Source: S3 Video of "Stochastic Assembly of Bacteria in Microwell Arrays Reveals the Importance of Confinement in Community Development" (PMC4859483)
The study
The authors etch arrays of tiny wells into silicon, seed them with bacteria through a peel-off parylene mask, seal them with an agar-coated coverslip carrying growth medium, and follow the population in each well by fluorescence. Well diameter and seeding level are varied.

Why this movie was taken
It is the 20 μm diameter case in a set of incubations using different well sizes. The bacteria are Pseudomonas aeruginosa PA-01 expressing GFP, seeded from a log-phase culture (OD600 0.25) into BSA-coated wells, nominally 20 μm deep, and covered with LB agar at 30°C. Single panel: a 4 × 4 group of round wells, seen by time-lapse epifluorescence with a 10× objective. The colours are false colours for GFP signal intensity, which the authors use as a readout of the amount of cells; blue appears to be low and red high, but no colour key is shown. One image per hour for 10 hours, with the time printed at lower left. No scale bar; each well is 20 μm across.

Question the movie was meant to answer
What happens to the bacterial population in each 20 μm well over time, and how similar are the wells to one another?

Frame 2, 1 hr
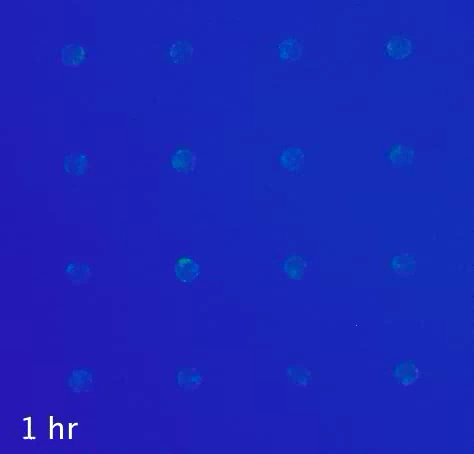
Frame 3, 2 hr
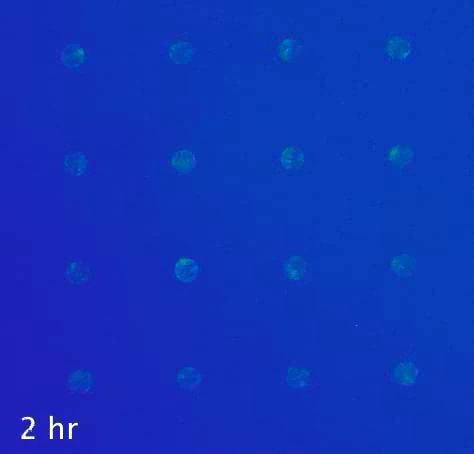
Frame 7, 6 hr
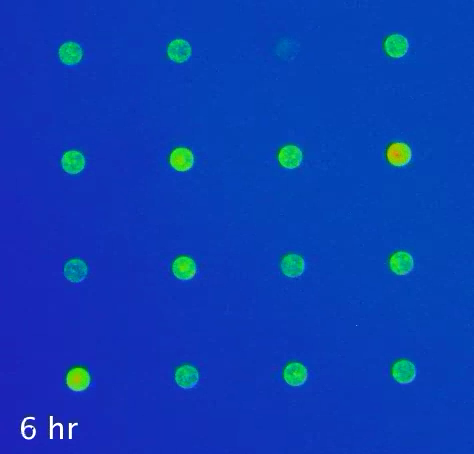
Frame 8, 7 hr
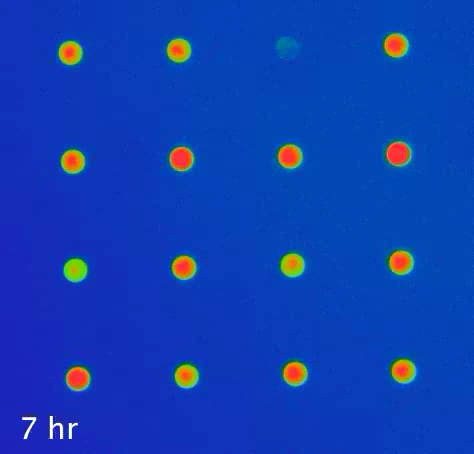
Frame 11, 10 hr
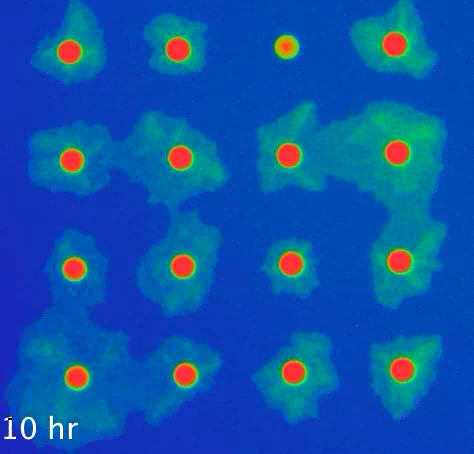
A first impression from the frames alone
Populations break out of sealed wells only after filling them, in order of head start. Seen: growth stays inside the wells through the steep rise (6 to 7 hr in the sheets, 8 hr in the notes). Thin, sharp-edged sheets then leave the 6 hr leaders by 9 hr and all 15 on-time wells by 10 hr, while the late well stays confined. Inference: confinement fails at a population threshold, perhaps when growth pressure lifts the agar or crowded cells start surface motility, rather than at a fixed time. From established knowledge, P. aeruginosa swims and twitches, so the absence of visible leakage for hours suggests the lid seals well until the well is full. Thin leakage below detection is not excluded.

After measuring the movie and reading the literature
Bacteria spill from microwells only after filling them
In one array of 16 tiny wells capped with nutrient jelly, bacteria stayed put for about eight hours and then spread as thin sheets from 15 of the 16 wells, starting with the four that had grown fastest; later work on the same device already described cells outgrowing nearly full wells.

The decisive tests are missing: no unsaturated well signal at breach, no second time-lapse array, no motility mutants. What follows is one movie of 16 wells.

Pseudomonas aeruginosa sealed in 20 μm wells stays in its wells while it grows, then spreads as thin irregular sheets between silicon and agar. The first reader's description holds. Signal outside 16 of 16 wells is flat to 6 h and shows only a faint uniform glow at 7-8 h, when 15 wells are near the top of the colour scale. Four wells have clear sheets at 9 h and 15 of 16 at 10 h; the late well has none.

The order is the strongest part. All four early breachers are the four brightest wells at 6 h, and growth timing predicts sheet area with rank correlations near -0.9. It is not strict: the brightest well has a smaller sheet than the second, one average well has the fifth-largest fringe, and the slowest on-time well ends with a larger sheet than two faster ones. The head start lies in leaving lag, not in seeded fluorescence, which predicts nothing. The late well stays closed between neighbours that have opened, which argues against a lid failing everywhere, but it is a single well. No sheet is detached from a well.

That wells are full before they open comes from the paper's plot, where on-time wells pass a cell volume fraction of 1 and the late well reaches about 0.7. The 5 μm wells, which plateau below 1, show no visible sheet in 34 of 34, at poor resolution.

A threshold as such is untested. Breach follows filling by 1-3 h, and a fixed delay after growth begins would give the same order. Growth pressure and surface motility, both with precedent under gel, cannot be separated. In the 24 h figure, unsaturated wells have small off-centre patches beside them, which limits any general rule. The 24 h movie carries a faint imprint of the same sheets and is probably the same array, not a replicate, although its well levels match only weakly.

The source paper shows the event in S3 Video, but the text I read does not mention it, and Fig 5A's images stop at 8 h. A later paper on the same platform and species states that cells could outgrow a well once nearly filled, and links this to falling fluorescence. Only the well-by-well order in a single-strain array is left as new. Practically, signals from full wells after about 8 h should not be treated as confined.

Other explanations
1. Time since growth began, rather than a population threshold: cannot be separated from the best explanation with these data and is included in its 70%.
2. Fixed clock time or lid failure (drying, agar shifting), 15%. For: 15 of 15 open between 8 and 10 h. Against: order tracks growth, early breachers are scattered, and the late well between breached neighbours stays shut. That last point is one well. A lid opening everywhere with sheets visible only where cells are many would mimic the ordering, and is not fully excluded.
3. Cells stranded on silicon growing into patches, 8%. For: the paper reports background cells, S4 Fig shows free or off-centre patches, and a patch enters S5 from off field. Against: 0 free islands here; every sheet joins a well.
4. Bloom or display saturation, under 2%: explains the uniform 7-8 h ring rise, not irregular bridged sheets.
5. Mechanism, untested: growth pressure (about 55%) or surface motility (about 45%). Lobed outlines and an advance of about 20 μm/h (assuming a 20 μm well spans 23-24 px) fit either. The paper saw no motility inside wells after growth, but the sheet itself was not examined.

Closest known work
Nearest: PMC5808251 (opened). Same platform and species, agarose lid, wells 20-100 μm wide and 5 μm deep, T6SS mutants. It states that T6SS+ cells 'could outgrow a well once the interior of the well cavity had become nearly filled' and that this may explain the sharp decay of GFP. Same: breakout after near-filling and loss of in-well signal. Left as new: only the well-by-well order in one single-strain array of deeper wells; no such ordering in the passages read.
PMC7813777 (opened): Pantoea in 10 μm wells under a PEG membrane; in 14% of co-culture wells microcolonies appeared to grow out into the membrane space. Differs in species, lid and timing.
PMC5253354 (opened): P. aeruginosa interstitial expansion by twitching; rafts needed to leave furrows. Precedent for motility; no filling threshold.
PMC4208374 (opened): E. coli microcolonies under agarose; mechanical transition from planar growth to invasion. Precedent for pressure; different geometry.
PMC8112864 (abstract only): swarming in circular microwells, not escape.

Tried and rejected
- Seeding level as the head start: 0 h level does not predict 6 h level or 9 h sheet (rho 0.15 and 0.16).
- Leakage before filling: ring flat to 6 h; small uniform 7-8 h rise consistent with bloom. Single cells below detection are not excluded.
- Independent surface colonies: 0 free islands.
- S4 as a contradiction ('no sheets at 24 h'): rejected. Its detrended background correlates with the S3 sheet map only in the original orientation (r 0.49 with 10 h, 0.51 with 9 h; the seven other orientations 0.23 or less). Against identity as the same array: 24 h well level against 6 h level is weak (rho 0.39, p=0.13), and the S4 contrast between sheet and background is small (0.003). The late well is among the dimmest (0.493), but one other is as dim (0.492).
- S5: signal 5-7 px from 34 grown wells rises with the wells (0.074 to 0.145), consistent with blur, and falls again; a corner patch is visible, but resolution is poor, so a small leak would be missed.
- Wider claim that under-filled wells never release: dropped, because S4 Fig shows patches beside unsaturated wells at 24 h.

